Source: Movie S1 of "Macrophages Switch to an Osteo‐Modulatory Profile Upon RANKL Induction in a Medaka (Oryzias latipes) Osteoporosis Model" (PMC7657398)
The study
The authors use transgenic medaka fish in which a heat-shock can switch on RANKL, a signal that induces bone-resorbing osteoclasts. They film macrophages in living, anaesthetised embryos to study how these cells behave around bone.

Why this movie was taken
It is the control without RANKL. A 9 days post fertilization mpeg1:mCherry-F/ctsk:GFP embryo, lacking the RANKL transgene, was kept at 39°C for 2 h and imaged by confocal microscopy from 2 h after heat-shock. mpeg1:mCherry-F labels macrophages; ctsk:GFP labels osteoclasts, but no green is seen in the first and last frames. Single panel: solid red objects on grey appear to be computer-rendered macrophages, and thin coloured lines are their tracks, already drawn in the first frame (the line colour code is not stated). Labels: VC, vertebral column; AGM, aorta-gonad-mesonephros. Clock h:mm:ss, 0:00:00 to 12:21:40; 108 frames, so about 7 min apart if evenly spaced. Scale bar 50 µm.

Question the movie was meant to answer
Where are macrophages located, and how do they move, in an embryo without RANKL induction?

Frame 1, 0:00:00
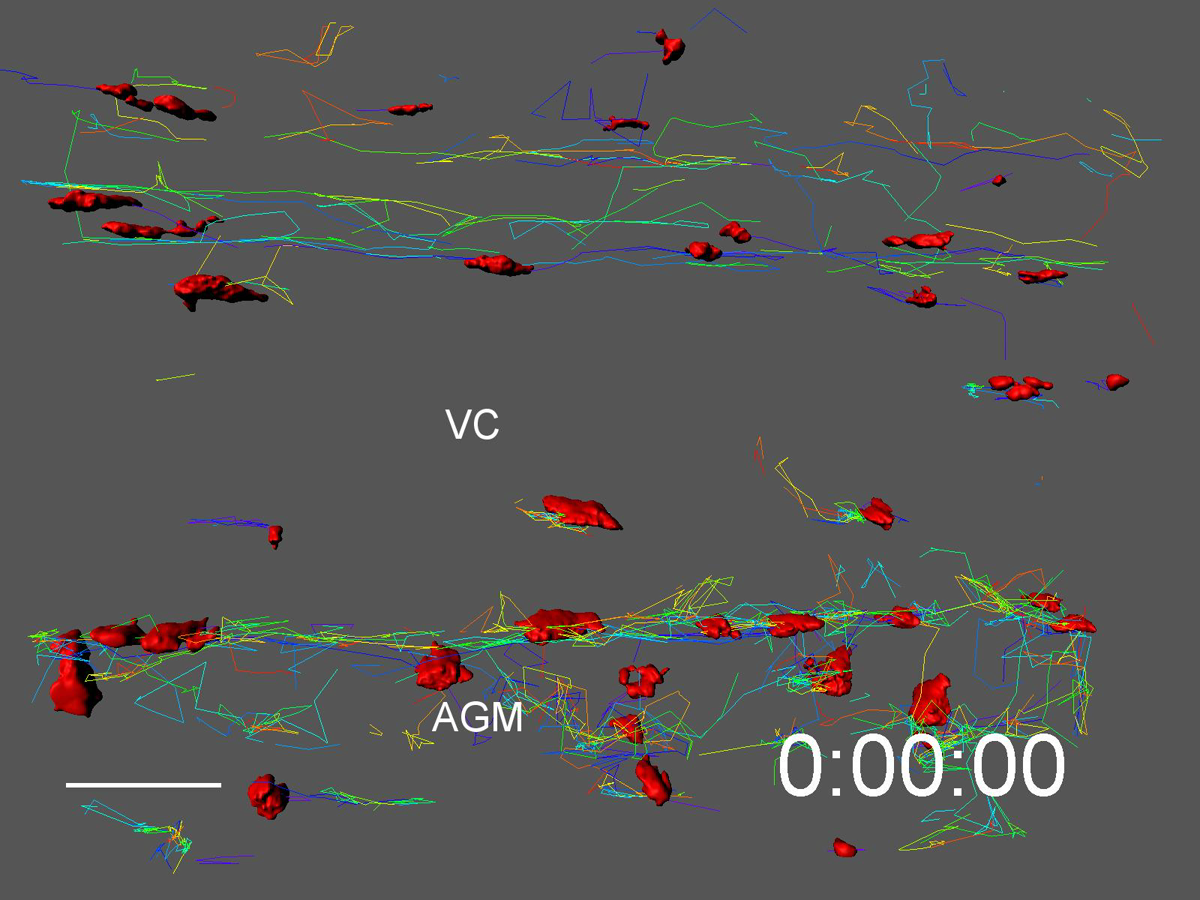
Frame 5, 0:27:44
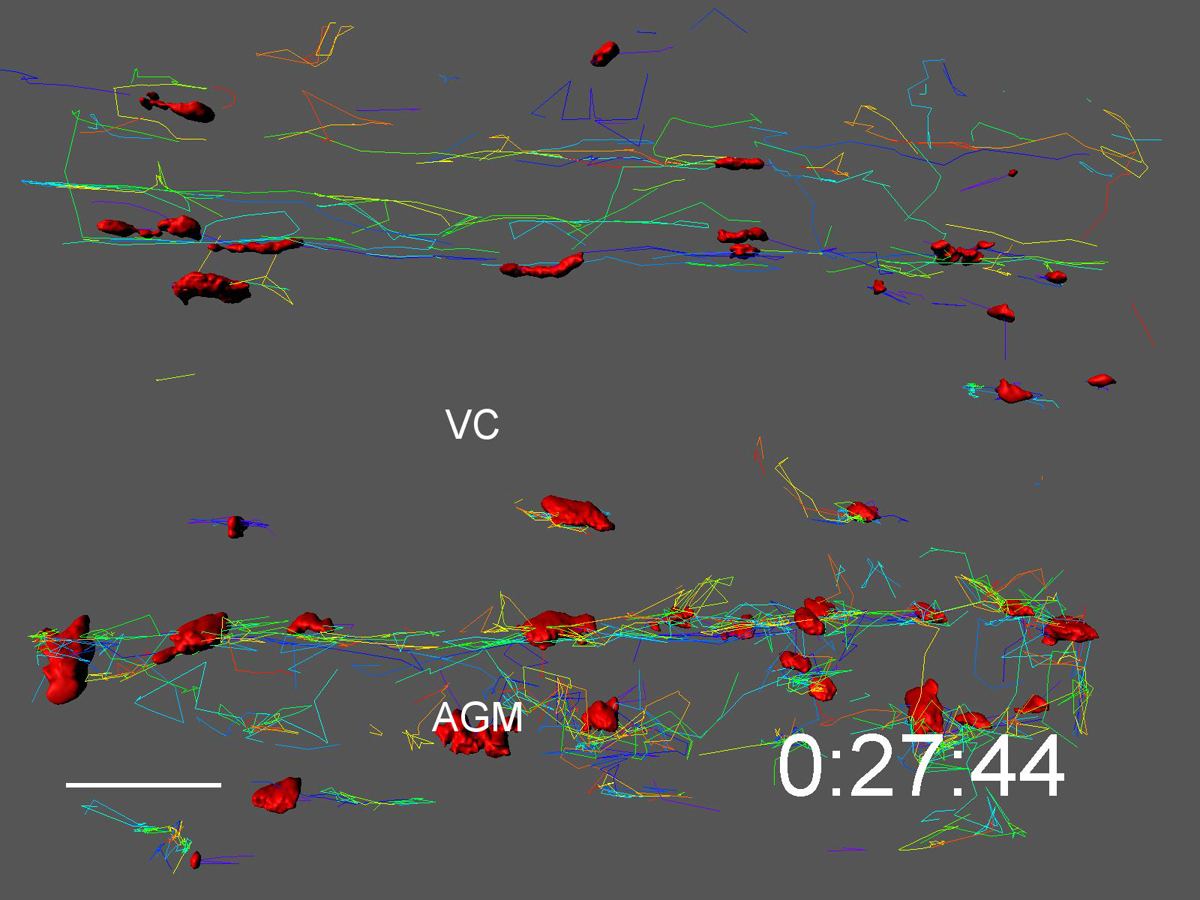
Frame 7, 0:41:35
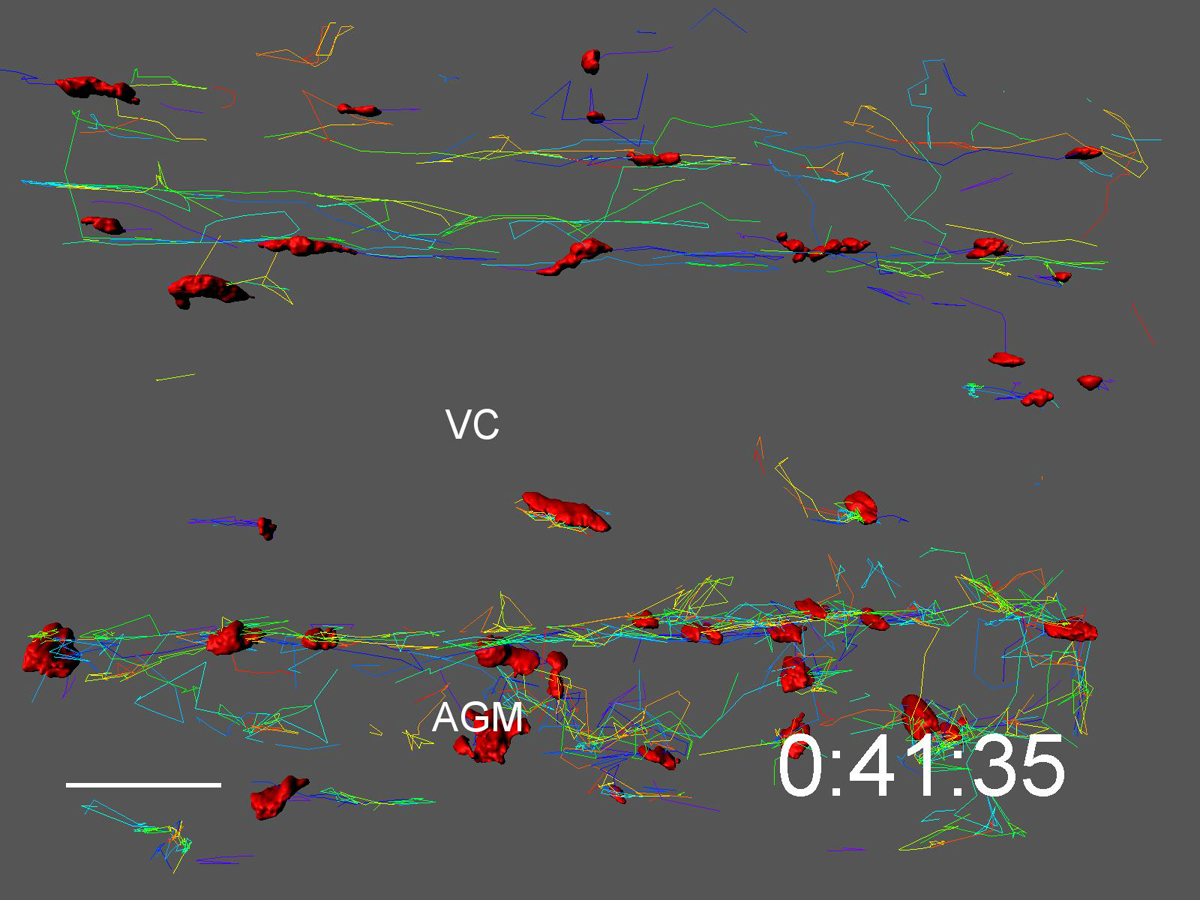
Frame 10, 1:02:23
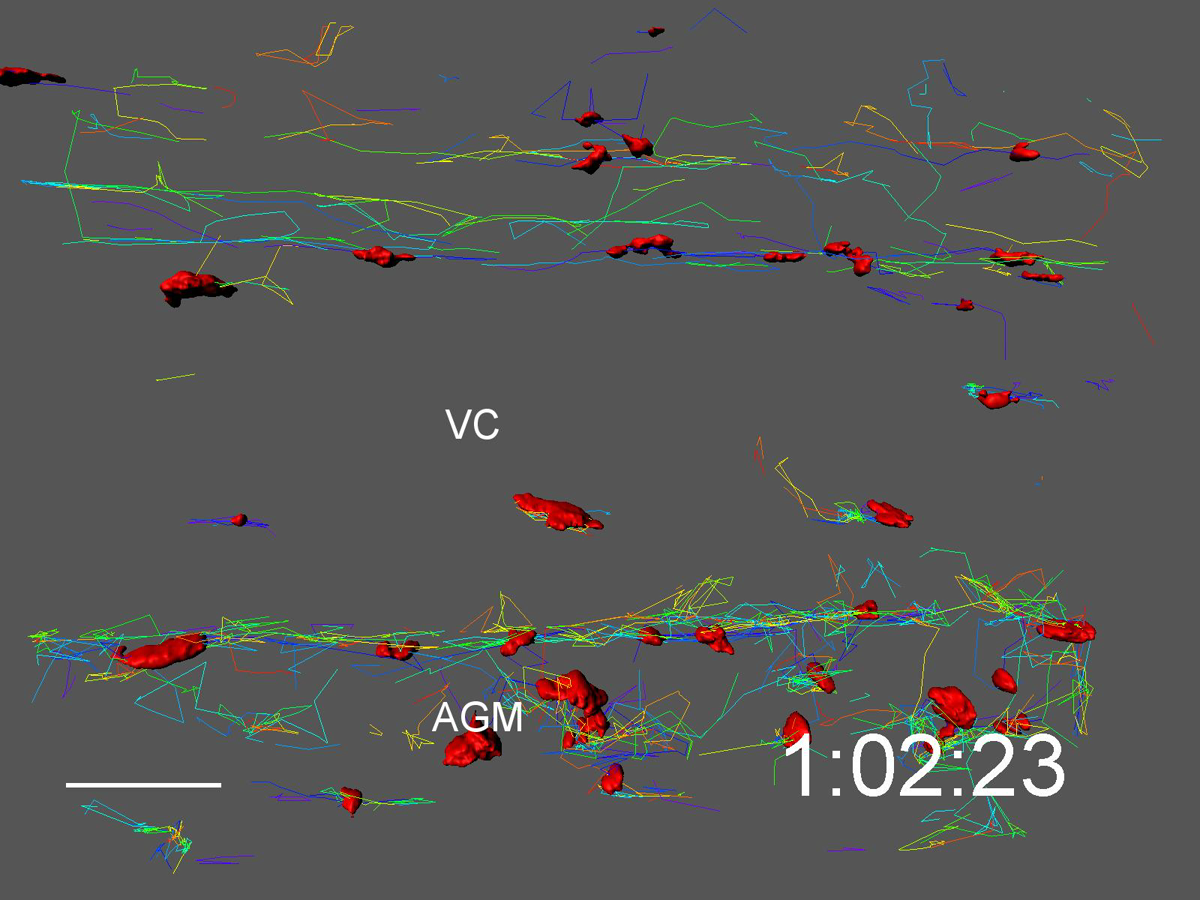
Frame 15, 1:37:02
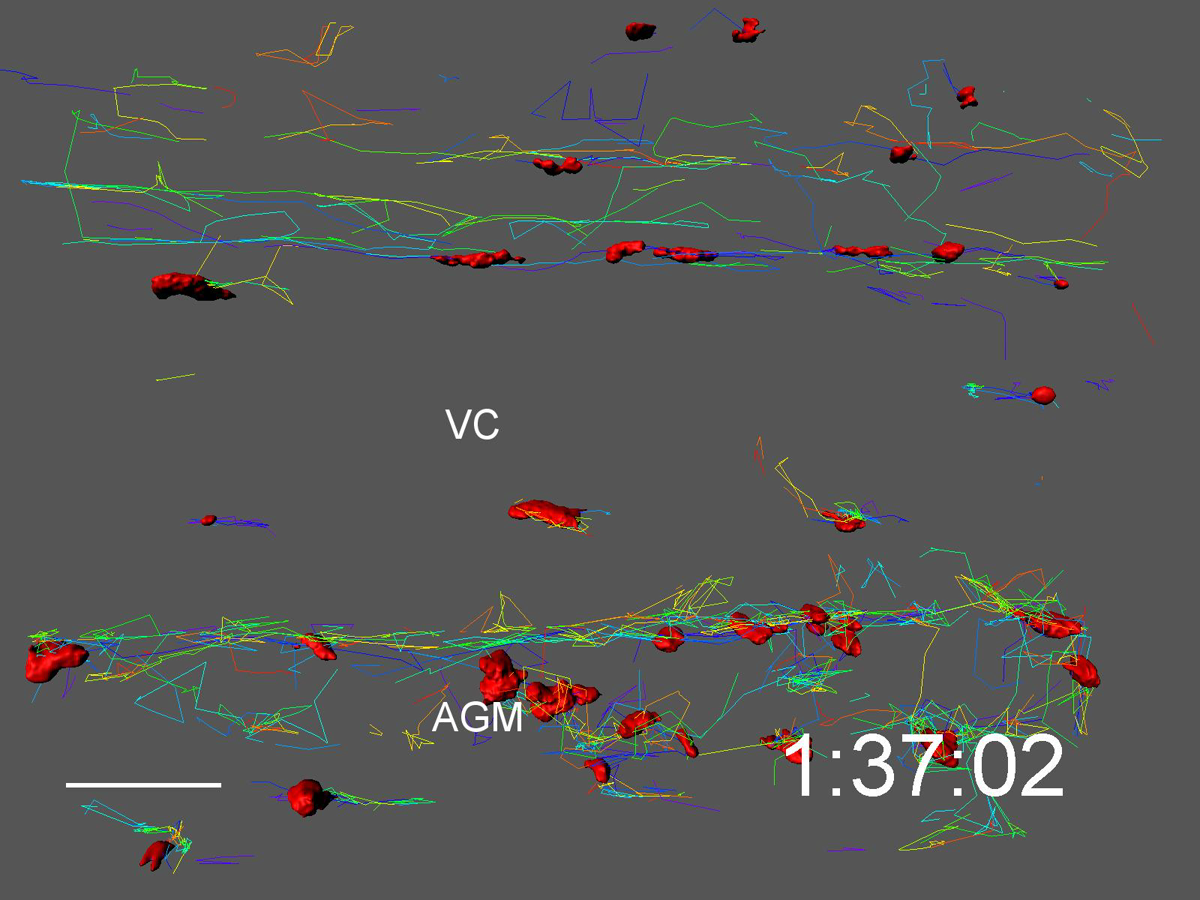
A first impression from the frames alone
Marginal macrophage sites are roughly evenly spaced, possibly one per vertebral segment. Seen in frames: only three places along the ventral margin hold macrophages for long. One is a small shuttling cell, present mainly in the first 3 hours; the other two sites are occupied for almost the whole movie. Read against the scale bar, neighbouring sites are roughly 110 and 95 µm apart, while the strip just below has many cells at irregular spacing. The bulky cells probe, slide and generally return. Established: vertebral bodies, arches, nerves and intersegmental vessels repeat segmentally. Inference: each site may be a segmental niche, such as an arch base or vessel entry point, with one macrophage holding it. Three sites cannot establish regularity.

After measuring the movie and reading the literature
Spacing of macrophages along the uninduced fish spine
In one control fish embryo, two macrophages stayed near separate spots under the spine for about 12 hours and a third small one was seen only in the first 3 hours; three cells cannot show a one-per-vertebra rule, and of two other uninduced fish pictured clearly enough to judge, one hints at such a pattern and one does not.

The test this idea needs, lining cells up with vertebrae, cannot be run: the movie shows only rendered macrophages, with no bone or vessels. What can be judged is whether the places exist and whether their spacing says anything.

Most macrophages in this uninduced medaka embryo travel along a strip beneath the spine. Three places on the ventral margin above it hold cells, and two of the three do so for long. One macrophage (B) is present in all 108 frames and stays within 30 um. A second (C) is also present throughout, but leaves the margin three times, returns twice, and is away when filming ends. The third (A) is a small object seen in 16 frames, last at about 3 h. Gaps are 106 and 92 um, each varying by about 10 um. Only 10 of 283 objects in that band lie elsewhere. The column's dorsal margin and mid-height also hold long-staying cells, in 106 and 70 frames, so the ventral trio is a selection.

Three random points are this even 7-17% of the time. Cells placed freely, one per vertebra, give gaps from 50 to 170 um and are no more even than chance. Spacing alone therefore neither supports nor refutes the idea. Folding the positions at a vertebral period gives answers that change with the period and cells chosen, and the three sites fail at 110 um (p 0.14).

Other fish give mixed, indirect evidence. In Movie S2, one RANKL-induced fish with three outlined vertebrae, the ventral margin is occupied over bodies and empty over discs early on, repeating at 108 um; the strip below is less periodic, but so is the dorsal margin. Of two legible uninduced stills, Fig 3C shows macrophages at successive arch bases and Fig 3B, a younger fish, does not.

My best account is that a few macrophages patrol short stretches of vertebral bone, whose segments set their approximate positions (0.4). Chance is equally likely (0.4). A niche holding one macrophage per segment is undemonstrated (0.1), and its cause is untested.

The nearest paper is the source itself. It states that a few uninduced cells lie near arches and vertebral bodies, and Fig S1A displays these tracks. What remains is the long stay of two cells in one fish and a spacing that three cells cannot establish; I found neither analysed in the passages read, nor in six searches. Scoring existing uninduced stacks for macrophage position within each vertebra would settle it cheaply.

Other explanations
1. Chance placement of three sparse cells (0.4). For: gap ratio P 0.07-0.17; site A in only 16/108 frames; A-B-C phase p 0.14 at 110 um. Against: segmental placement occurs in S2 and by eye in Fig 3C, neither being this fish.
2. Spacing by mutual avoidance (0.05). For: neighbouring sites stayed at least 60 um apart. Against: in the strip below, cells bunch and cross in the position plot, by eye; Fig 3C cells sit on anatomy. Encounters untested.
3. Vessel- or nerve-associated sites (0.15, can overlap the main reading). For: intersegmental vessels and nerves are segmental (established knowledge). No vessel or nerve marker in any movie, so untested.
4. Rendering artefact (0.05 for the long-lived sites, higher for the end of A). For: only thresholded surfaces are shown. Against: B and C change shape and move about 2 um per frame.
Spacing does not discriminate between these: one cell placed freely in each 88 um body gives gaps of 50-170 um (5-95%) and the observed evenness with P 0.18, against 0.07-0.17 for random points.

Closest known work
PMC7657398 (source, opened in passages) is nearest. Same: few macrophages near arches and vertebral bodies without RANKL; bone-restricted, disc-sparing recruitment with RANKL. Left over: how long two uninduced margin cells stay (about 12 h, one fish) and the unproven spacing.
PMC4770141 (opened in passages): medaka RANKL model; no ctsk osteoclasts in the trunk of uninduced larvae at 11 dpf, ectopic ones on centra and arches after induction. It concerns osteoclasts, not uninduced macrophages.
Search abstract only, not opened: PMC8911226 (osteoblast transcriptome, same model); PMC4073276 (zebrafish notochord inaccessible to leukocytes); PMC12516128 (skin Langerhans cells).
Six searches found no paper on one bone-margin macrophage per vertebra; the search covers only openly licensed titles and abstracts.

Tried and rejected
Folding S1 positions at 92, 100, 110, 128 and 146 um for three sets of cells (15 tests, uncorrected): A-B-C fits 100 um best (p 0.02) and 110 um poorly (p 0.14); five cells give p 0.12-0.74; six give p 0.04 at 110 um and 0.07 at 128 um. The result depends on period and cells, so no weight is placed on it.
Gap evenness as a test of one-per-vertebra: it cannot separate that model from chance.
Vertebral period from other panels: by eye S5, S7 and Fig 3C suggest 125-135 um and Fig 5A about 150 um, against 110 um measured in S2; the period in the S1 fish is unknown.
Locating bone, vessels or nerves in S1: not possible, no such channel.

